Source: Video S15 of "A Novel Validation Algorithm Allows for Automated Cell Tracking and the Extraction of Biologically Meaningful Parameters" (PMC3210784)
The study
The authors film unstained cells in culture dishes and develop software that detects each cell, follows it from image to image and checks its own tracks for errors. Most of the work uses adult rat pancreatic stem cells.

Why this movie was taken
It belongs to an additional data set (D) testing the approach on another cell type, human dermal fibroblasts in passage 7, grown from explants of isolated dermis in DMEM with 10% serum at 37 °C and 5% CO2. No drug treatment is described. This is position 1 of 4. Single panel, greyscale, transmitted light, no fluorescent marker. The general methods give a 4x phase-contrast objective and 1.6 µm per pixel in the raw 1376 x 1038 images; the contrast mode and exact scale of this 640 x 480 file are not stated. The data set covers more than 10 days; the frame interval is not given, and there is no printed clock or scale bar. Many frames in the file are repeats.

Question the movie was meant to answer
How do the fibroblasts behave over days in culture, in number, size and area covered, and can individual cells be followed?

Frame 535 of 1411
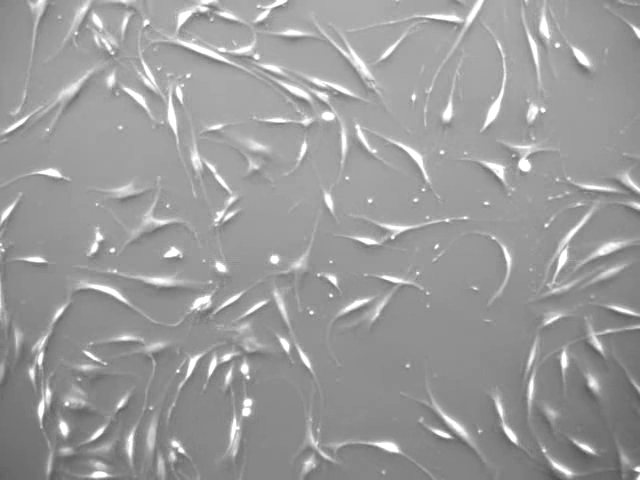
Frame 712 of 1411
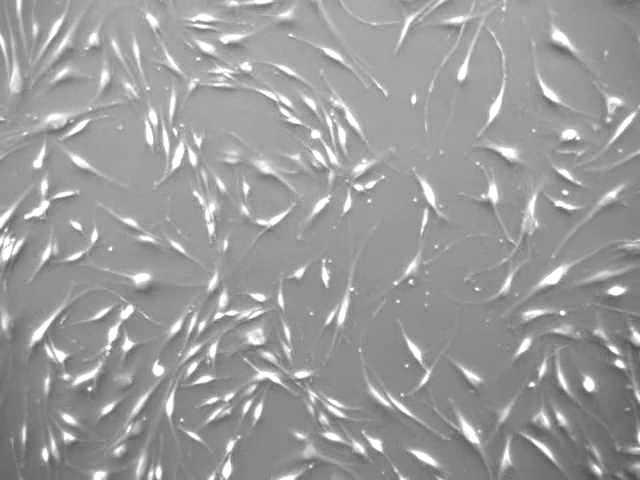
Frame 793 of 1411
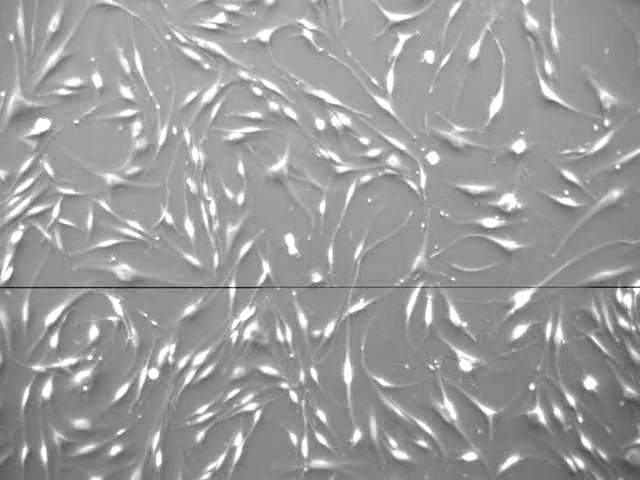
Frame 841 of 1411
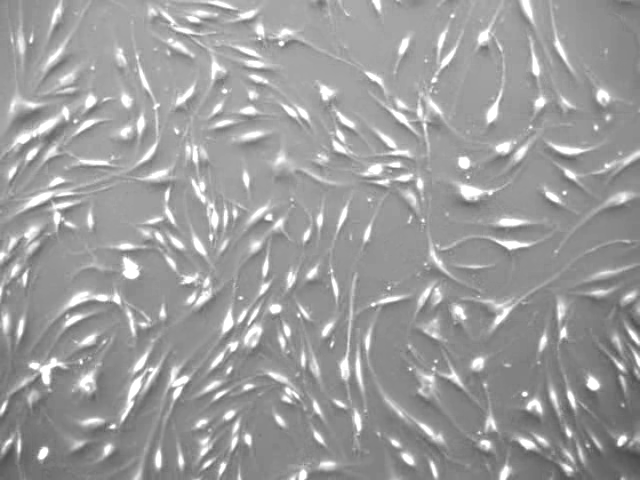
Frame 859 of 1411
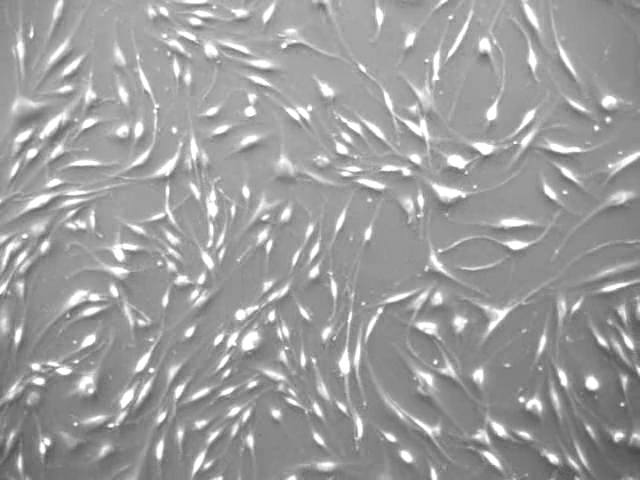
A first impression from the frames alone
A flat cell becomes a ball for about five hundred frames, then briefly looks two-lobed and returns to one compact body. Seen: flat and pale until about 535, thickening at 565-605, a bright ball from about 645 to 1129, then two touching lobes at 1169 and one compact body at 1177-1209. Elsewhere in this movie rounding to cleavage takes only a few frames. Known: furrow regression yields a binucleate cell, and a poorly attached living cell can stay rounded. Inference: the duration is too long for ordinary mitosis here. It may be weakly adherent non-mitotic rounding followed by a failed division, or by brief overlap with a neighbour.

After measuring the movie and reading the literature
One spread fibroblast may have failed to divide
One fibroblast whose bright body sat almost still for most of the movie suddenly pulled in, looked two-lobed as dividing neighbours do, and then appeared as one body to the end, which may be a failed cell division but could be two overlapping cells.

The sequence the first reader described is in the pixels, but its two halves need different explanations, and the second is less certain than I first wrote.

The long 'ball' is probably not a detached, rounded cell. At 403-535 the cell has a central body with long pale processes. Its centre then brightens to saturation and becomes round, while pale processes remain visible to about 664. The body stays within 6 x 4 px from 553 to 1159. Bodies across the culture also get rounder, and 3 of 3 other fibroblast movies contain long-lived compact bodies. One such S16 cell pulled in and divided. I read ours as the thick, clipped centre of an attached interphase cell, unusual for its stillness.

The short event is distinctive but is a single case. The cell shows a tail at 1153-1156, is compact at 1159, jumps about 15 px by 1162, is two-lobed through 1171, and is one body at 1174 at every threshold tried. Ordinary divisions here show the same order and then separate. In a random gallery of 20 transient round bodies, 7 were clear divisions by eye and all 7 separated. In ours nothing is seen to leave during the remaining 237 file frames.

Two results count against failed division. First, a control pair at (176,168) also measured as one body of 130-162 px for three kept frames, then came apart, so the size of the merged body does not distinguish fusion from contact. Second, our cell lands against a neighbour, bright signal in the area stays raised, and the final body is no larger than before the event. The neighbour is visible beside the lobes, and the persistence as one body is far longer than in the control, but I did not trace every neighbour.

I therefore put failed cleavage at about 50%, overlap at 30% and mechanical recoil without mitosis at 20%. Mitosis, furrow regression and two nuclei are inferred; the cause is untested. A DNA and membrane label, or the missing frames, would be needed.

The source paper's searched passages do not describe such an event; Figure S2 could not be opened. Cytokinesis failure in human dermal fibroblasts has already been scored by phase-contrast time-lapse (PMC6053425), and furrowing followed by daughter fusion filmed on soft gels (PMC4571092). At best this is one more case of a known event.

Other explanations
1. Overlap: a second daughter hidden by, or re-spread among, the neighbours, or the neighbour briefly forming the second lobe (about 30%). For: the jump ends against an elongated neighbour that dims at 1174 and brightens by 1192; bright signal in the area rises from about 33,000 to 39,000-42,000; the (176,168) control looked single and then separated; the S16 cell divided into a large and a small body that touched before parting. Against: neighbour seen separately at 1162-1171; nothing separates by 1411. I did not follow every neighbour, so a daughter that left in contact with one is not excluded.
2. Detachment and recoil with temporary deformation, no mitosis (about 20%). For: tail, bead, 15 px jump, almost no ball stage. Against: two near-equal round lobes at 1168-1171.
3. Weakly attached non-mitotic rounding through 565-1150 (under 10%; a separate question from the event). Against: pale processes to 664 and fixed position; one similar S16 cell later divided.
4. Display or splice artefact (unlikely): background median 150-153 from frame 181 on, and the jump is not shared by neighbours.

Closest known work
Nearest opened: PMC6053425 (passages): cytokinesis failure rates in human dermal fibroblasts by phase-contrast time-lapse, higher with donor age. Same cell type, method and kind of event; differs in counting populations at 2.5 min. Left as new: only one probable case with a long prior history.
PMC4571092 (passages): human dermal fibroblasts on soft gels furrow, then daughters fuse; about 23% fail; on hard substrate they complete. Same furrow-then-merge; differs in substrate.
PMC4562906 (passages): binucleation after cytokinesis failure in Ras-induced fibroblasts.
PMC13147676 (listing only): spontaneous genome doubling in mouse embryonic fibroblasts.
PMC6702736, PMC5823655 (listings only): abscission or furrow regression in detached human fibroblasts.

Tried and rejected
Area of the merged body as proof of fusion: rejected, the overlap control gives the same pattern. Splice or repeat at 1162: rejected. Cell replacement in 553-1159: rejected. Automatic search for further cases: 12 candidates, failed its positive control. Late notch as two nuclei: rejected, other bodies show similar shading. A check returned nothing; redone as a check.

